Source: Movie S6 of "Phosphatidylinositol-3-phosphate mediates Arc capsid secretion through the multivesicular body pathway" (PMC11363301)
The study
The authors express tagged Arc in mammalian cells and use biochemistry, live imaging and superresolution imaging to ask which membranes, lipids and vesicles Arc associates with inside cells and how it is released in extracellular vesicles.

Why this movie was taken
It is one of a set in which HaloArc is imaged together with different markers of the endo-lysosomal system. Here a live HEK293T cell co-expresses HaloArc (mouse Arc with an N-terminal HaloTag, labelled with 200 nM JF549 HaloTag ligand; magenta) and sfGFP-CD63 (a multivesicular body marker; green). Overlap of the two colours appears white. No drug or knockout is mentioned for this movie. It is a single merged two-colour view, taken by HILO (inclined light-sheet) microscopy. The printed clock runs from 0 to 45 s over 452 frames, about 0.1 s per frame. The scale bar has no printed length; it is 5 µm in the related figure, so probably the same here.

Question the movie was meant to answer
Where is the HaloArc signal relative to CD63-labelled structures, and how do the two signals behave relative to each other over time?

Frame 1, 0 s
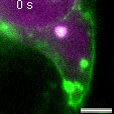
This HEK293T cell carries Arc, a Gag-like protein made in the cytosol, alongside CD63, a tetraspanin that marks late endosomes. Such endosomes become multivesicular bodies when their limiting membrane buds inward, enclosing some cytosol in intraluminal vesicles. In other work, these bodies either fuse with lysosomes, degrading their contents, or with the plasma membrane, releasing the vesicles as exosomes. If Arc leaves the cell this way, it should join CD63 compartments and move with them; the movie tests this over 45 s.

At the start, most HaloArc is diffuse through the cell body, stronger in one large area that may be the nucleus or a thicker region. One compartment, roughly 1.5 µm across at half its brightness if the bar is 5 µm, holds concentrated HaloArc together with CD63. Arc's association is selective: a slightly smaller CD63 body nearer the cell edge and the crowded CD63 membranes in the tapering tip, some enclosing a dimmer space, show little or no Arc enrichment. CD63 also outlines the plasma membrane, as expected for a tetraspanin that cycles through the surface and is probably overexpressed here.

The shared compartment is probably an enlarged multivesicular body, but one frame cannot tell whether Arc is inside it, on its membrane, or aggregated against it. Joint movement would support physical association.

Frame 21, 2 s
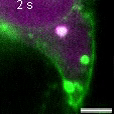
The CD63 endosomes behave differently over these two seconds. The smaller, Arc-poor body moves away from the tapering tip along the cell edge, covering about 0.6-0.7 µm if the bar is 5 µm, with most of the movement in the second half. For a compartment over 1 µm wide, this persistent drift suggests motor-driven transport, probably along microtubules. Dynein would fit movement toward the cell interior, but microtubule orientation is not visible. The body also looks slightly larger, probably because it is moving further into the thin illuminated plane, and it gains no obvious HaloArc.

The Arc-rich compartment shifts only about 0.2 µm, and its two signals stay together. That fits physical association, but the movement is too small to be a strong test. A narrow Arc-only fringe on the side nearer the large Arc-filled area could mean Arc extends beyond the CD63 signal, or the channels may be slightly misaligned. The crowded CD63 membranes at the tip stay largely in place.

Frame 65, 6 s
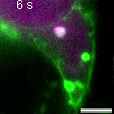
The Arc-rich compartment gives a better test of association here. It drifts slightly toward the cell edge for most of the interval, then shifts back about 0.4 µm (if the bar is 5 µm) within the last second, and HaloArc and CD63 make the reversal together. Two separate structures that merely overlapped would be unlikely to do this, so Arc is probably in, on or attached to the endosome. The reversal could reflect opposing motors, a brief tug, or jostling by the surrounding cytoplasm. The Arc-only fringe stays on the side facing the large Arc-filled area whichever way the compartment moves, so delay between channels does not explain it; uneven Arc distribution or fixed misalignment still could.

Diffuse HaloArc in the cytoplasm between the two endosomes falls by about a quarter on the displayed scale, while the large Arc-filled area stays steady. Bleaching of a thin cytoplasmic layer or a change in its depth could explain this; no new Arc cluster forms to account for it.

The Arc-poor body travels another 0.5 µm or so along the edge, mostly early, then slows. That resembles a run giving way to a partial pause, and it still gains no visible Arc. The tip cluster stays put.

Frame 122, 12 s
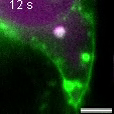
The Arc-rich endosome behaves as if loosely held in place. Its quick inward return continues for another 0.3 µm by 7 s (if the bar is 5 µm), where it lingers. It then moves about 0.55 µm toward the cell edge by 11 s, about half of it in one step near 9 s, and gives back roughly 0.3 µm within the last second. It ends almost where it stood at 6 s, repeating the earlier slow-out, quick-back pattern. Opposing motors, an elastic tether to the cytoskeleton or another organelle, or local cytoplasmic jostling could each explain this. The whole cell is not shifting, because the Arc-poor body stays nearly still.

HaloArc and CD63 keep company through both turns, strengthening the case for stable association, though this still cannot separate enclosed Arc from Arc bound to the outside. The Arc-poor body's slowing has become a true pause, and it still acquires no visible Arc, even as diffuse HaloArc in the cytoplasm toward the tip dims by about half between 8 and 10 s. At the tip, neighbouring CD63 lobes look closer together; they may be touching, but fusion cannot be resolved.

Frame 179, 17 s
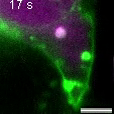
The Arc-rich endosome makes its largest swing so far. From about 14 s it moves some 0.6 µm inward and slightly toward the tip by 16.5 s (if the bar is 5 µm), then recovers about two thirds of this within a second, ending about 0.2 µm from where it began. HaloArc and CD63 make the swing and the return together, so this is another useful test of their association. Their two centres separate slightly more at the inner turning point, with Arc toward the large Arc-filled area, then draw closer again. The endosome is nearly stationary there, so delay between channels does not explain it; tilting of an unevenly loaded endosome, or focus, could.

The compartment's HaloArc looks stronger relative to CD63 mainly because its CD63 dims by nearly a fifth. CD63 loss could do this, but so could a rotation or change in depth within the thin illuminated plane, which I think more likely over five seconds. The change gives no evidence of Arc loading.

The Arc-poor body creeps only about 0.2 µm farther along the cell edge while appearing gradually larger. A much dimmer CD63 patch becomes visible on its tip side, but the two do not merge, so more of the body entering focus is likelier than growth. It still shows no HaloArc enrichment, which argues against Arc simply accumulating on every CD63 membrane. The tip cluster stays nearly in place.

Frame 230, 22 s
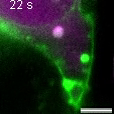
The Arc-poor CD63 body reverses course here. It stays almost still for about four seconds, then moves about 0.3-0.4 µm (if the bar is 5 µm) back toward the tip and slightly inward in less than a second. A gap opens between it and the plasma membrane, and its CD63 stays concentrated, so its closeness to the surface led to no visible fusion or release. The dimmer CD63 patch on its tip side stays separate.

The Arc-rich endosome drifts back toward the cell edge until 21 s, then moves inward about 0.4 µm at nearly the same moment and in a similar direction, carrying HaloArc and CD63 together. The tip cluster stays put, so the whole cell did not shift. Separate motor tugs could coincide, but local cytoplasmic movement or a shared cytoskeletal pull could have displaced both.

During this inward step, Arc lies more clearly on the side facing the large Arc-filled area, as it did at the inner turning point of the last swing. A separation that widens and narrows is not what a constant channel misalignment would give, so Arc is probably uneven in or on the endosome, although changing focus remains possible.

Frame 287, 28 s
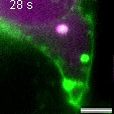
The Arc-rich endosome now makes its longest excursion. It first continues inward about 0.2 µm, turning at 24 s, then drifts steadily back across the cell toward the edge and away from the tip, covering about 1 µm in 4.5 s (if the bar is 5 µm) without the quick return seen earlier. At roughly 0.2 µm/s this is slow for sustained motor transport, so a shifting tether, cytoplasmic flow or opposed motors could also explain it. In other work, vesicles carrying both dynein and kinesin pause and reverse without any regulator [PMC10662051]. HaloArc and CD63 travel together throughout, the longest test of their association so far.

The offset between the two signals is widest at the inner turning point, with Arc toward the probable nucleus, and nearly disappears by 28 s. A fixed channel misalignment would not do this. The endosome also brightens in both signals and its long axis turns more across the cell, so an unevenly loaded body that rotates or changes depth explains the changes better than Arc loading. The Arc signal now extends beyond CD63 on several sides, though saturation and focus could mimic this.

The Arc-poor body finishes its tipward step, then slips back about 0.3 µm away from the tip, ending near where it began and still without visible Arc enrichment. Both bodies move away from the tip for a while, but only the Arc-rich one crosses the cell, so they do not share a single displacement.

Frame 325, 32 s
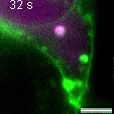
The Arc-rich endosome gives back part of its earlier excursion, so it was probably still loosely tethered rather than starting a long run. For about three seconds it creeps only 0.2 µm toward the tip (if the bar is 5 µm), then shifts inward by roughly 0.3 µm in under a second. HaloArc and CD63 make this quick move together, as in the earlier returns. An elastic tether or a brief motor tug could produce it.

The endosome also becomes rounder, smaller and dimmer in both signals, reversing the change at 28 s. This supports rotation or depth change over Arc loading, and gives no sign of Arc being shed separately. The Arc-only fringe again favours the side toward the large Arc-filled area, so the evidence that Arc surrounds the CD63 signal weakens. That area's smooth, curved border, partly traced by faint CD63, makes a nucleus more likely.

The Arc-poor body creeps slightly inward, still without visible Arc enrichment. At the tip, a short CD63 arm beside the main lobe brightens and the enclosed space narrows, probably through membrane rearrangement or movement into focus.

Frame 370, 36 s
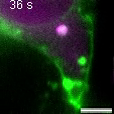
The Arc-poor endosome repeats its stop-and-go behaviour. It creeps slightly away from the tip for about three seconds, then moves roughly 0.7 µm (if the bar is 5 µm) toward the tip and inward in little more than a second. A brief motor tug or release from a tether could explain this. It pulls away from the plasma membrane again with its CD63 still concentrated, so it has not visibly fused there, and it still shows no Arc enrichment.

The Arc-rich endosome ends its inward move at 33 s and recoils about 0.35 µm toward the cell edge within half a second, with HaloArc and CD63 together. It then holds still until 36 s and edges out a little more as the other body jumps. The two late movements coincide but run in different directions, so they do not reflect one shared pull, although a local contraction or cytoplasmic flow could still have disturbed both. Its slightly larger, Arc-richer appearance resembles earlier reversible changes, probably in focus or orientation.

A CD63 spot just outside the cell outline beside the tip, only faint before, nearly doubles in brightness, without visible Arc. It could be extracellular vesicles, a membrane remnant or part of a neighbouring cell; in other work, released CD63 vesicles can remain stuck to the cell surface [PMC5839777]. No release event is seen. The tip cluster stays nearly in place.

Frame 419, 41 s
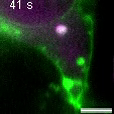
The Arc-rich endosome stays loosely held. It pushes out about 0.15 µm (if the bar is 5 µm) and recoils within the first second, holds still until about 39.5 s, then slips roughly 0.2 µm inward, with HaloArc and CD63 still together. It finishes smaller, with less Arc relative to CD63 and its Arc fringe on the nuclear side. HaloArc also dims by about an eighth in the probable nucleus but not in the cytoplasm between the endosomes. Uniform bleaching would not do that, so a change of depth is likelier, and no Arc fragment leaves the endosome.

The Arc-poor body overshoots toward the tip and recoils at the same moment as the other endosome's first movement, then pauses, creeping about 0.1-0.2 µm inward without visible Arc enrichment. The dimmer CD63 patch on its tip side draws close, leaving little gap by 41 s.

At the tip, CD63 outlines a rounder enclosed space with a dim interior. The narrowing at 32 s therefore probably reflected reversible shape or focus change, and whether this is a vacuole or cytosol between membranes remains unclear.

Outside the cell, the bright CD63 spot has become a pair that shifts about 0.4-0.6 µm toward the tip membrane, while two fainter spots farther away stay put. Free small vesicles would usually diffuse away much faster, so the pair is probably attached to membrane beside the cell.

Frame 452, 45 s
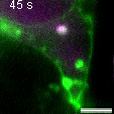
The Arc-rich endosome stays in place over the last four seconds, with no more than slight jitter, and it ends with HaloArc and CD63 still together. Its HaloArc is weighted toward the probable nucleus and CD63 shows more clearly on the opposite side, so Arc may be unevenly distributed in or on the endosome, though focus could contribute. HaloArc dims in the endosome, the probable nucleus and the cytoplasm alike, while the endosome's CD63 does not, so bleaching, illumination or focus is likelier than selective Arc release.

The Arc-poor body hovers for about a second, then slips roughly 0.45 µm toward the tip (if the bar is 5 µm) in about a second and settles, probably after a brief motor tug or tether release. This brings it against the dimmer CD63 patch beside the cell edge, and the two overlap by 44 s. They may be touching or docked, but neither fusion nor transfer can be resolved. The body remains bright in CD63 without visible Arc enrichment, which also argues against CD63 bleed-through producing the Arc signal. At the tip, the enclosed space becomes more triangular, while the outside spots barely move, consistent with attachment.

Across 45 s, one CD63 endosome retained Arc through repeated reversals while its neighbour stayed Arc-poor. That supports selective, stable association, but does not show Arc inside intraluminal vesicles or being released.

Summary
Arc is made in the cytosol, and CD63 marks late endosomes that can enclose cytosol in intraluminal vesicles. At 0 s most HaloArc was diffuse, strongest in a probable nucleus, and one roughly 1.5 µm CD63 endosome (if the bar is 5 µm) concentrated it. This endosome jittered and reversed within about 1.1 µm, as if loosely tethered: it swung inward at 7, 16 and 24 s, moved about 1 µm back outward by 28-29 s, then partly returned. HaloArc stayed with CD63 through 45 s. Diffuse HaloArc fell in the cytoplasm during the first 10 s, but in the probable nucleus only after about 31 s. Bleaching at one steady rate does not fit this well, so depth changes probably contribute. The endosome's own brightness changes mostly reversed or accompanied the late HaloArc decline.

A second CD63 body moved along the edge away from the tip, mostly in the first 6 s, paused, then stepped back near 22, 36 and 43 s, gaining no visible Arc. By 44 s it lay against a dimmer CD63 patch; fusion cannot be resolved. The CD63 cluster in the tip also stayed Arc-poor. It looked stationary over short intervals, but its main lobe crept about 0.7 µm inward overall. No endosome visibly fused with the surface.

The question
The movie answers this partly. HaloArc is mainly diffuse, but it also concentrates in, on or against one CD63 endosome, and the two signals move together from 0 to 45 s. Their step-by-step movements are strongly correlated, whereas those of the two endosomes are almost unrelated, so stage drift cannot explain the joint motion. The reversals near 6, 12 and 16 s and the long drift at 24-28 s are the best evidence for physical association. The association is selective: throughout, the smaller CD63 body and the tip membranes lack clear Arc enrichment, which also argues against bleed-through. Resolution prevents distinguishing Arc in intraluminal vesicles from Arc on the limiting membrane or an attached aggregate. One Arc-rich endosome cannot show how common this is, and no Arc loading or release is seen.

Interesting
1. Neighbouring CD63 compartments differ sharply in Arc. They may differ in age, lipids or degradative state, or one may have captured an Arc aggregate. I am confident of the difference, not its cause. Many cells could be scored with LBPA, LAMP1 and acidity markers, with ESCRT disruption and HaloTag-only controls.

2. Arc often favours the endosome's nuclear-facing side, and the offset from CD63 changes: almost none at the start and at 28 s, widest at the inner turning points near 16 and 24 s. A fixed channel misalignment cannot do this. An Arc subdomain or adjoining aggregate on a tilting endosome could, but so could focus. My confidence is low to moderate, because the offset is near or below the resolution limit. Bead-registered superresolution through focus, correlative electron microscopy and protease protection with selective permeabilisation could test this.

3. The cell edge shifts inward by about 0.3 µm beside the Arc-rich endosome and about 0.6-0.7 µm nearer the tip, as the tip lobe creeps inward. The opposite edge moves about 0.1 µm the other way and the membrane junction farthest from the tip stays still, so this is local narrowing rather than stage drift; my confidence is fairly high. It may carry some endosome movement with it, and both endosomes jumped together near 22 and 36-37 s. Membrane, actin and microtubule markers, with acute actomyosin or dynein inhibition, could separate cell-shape change from transport.

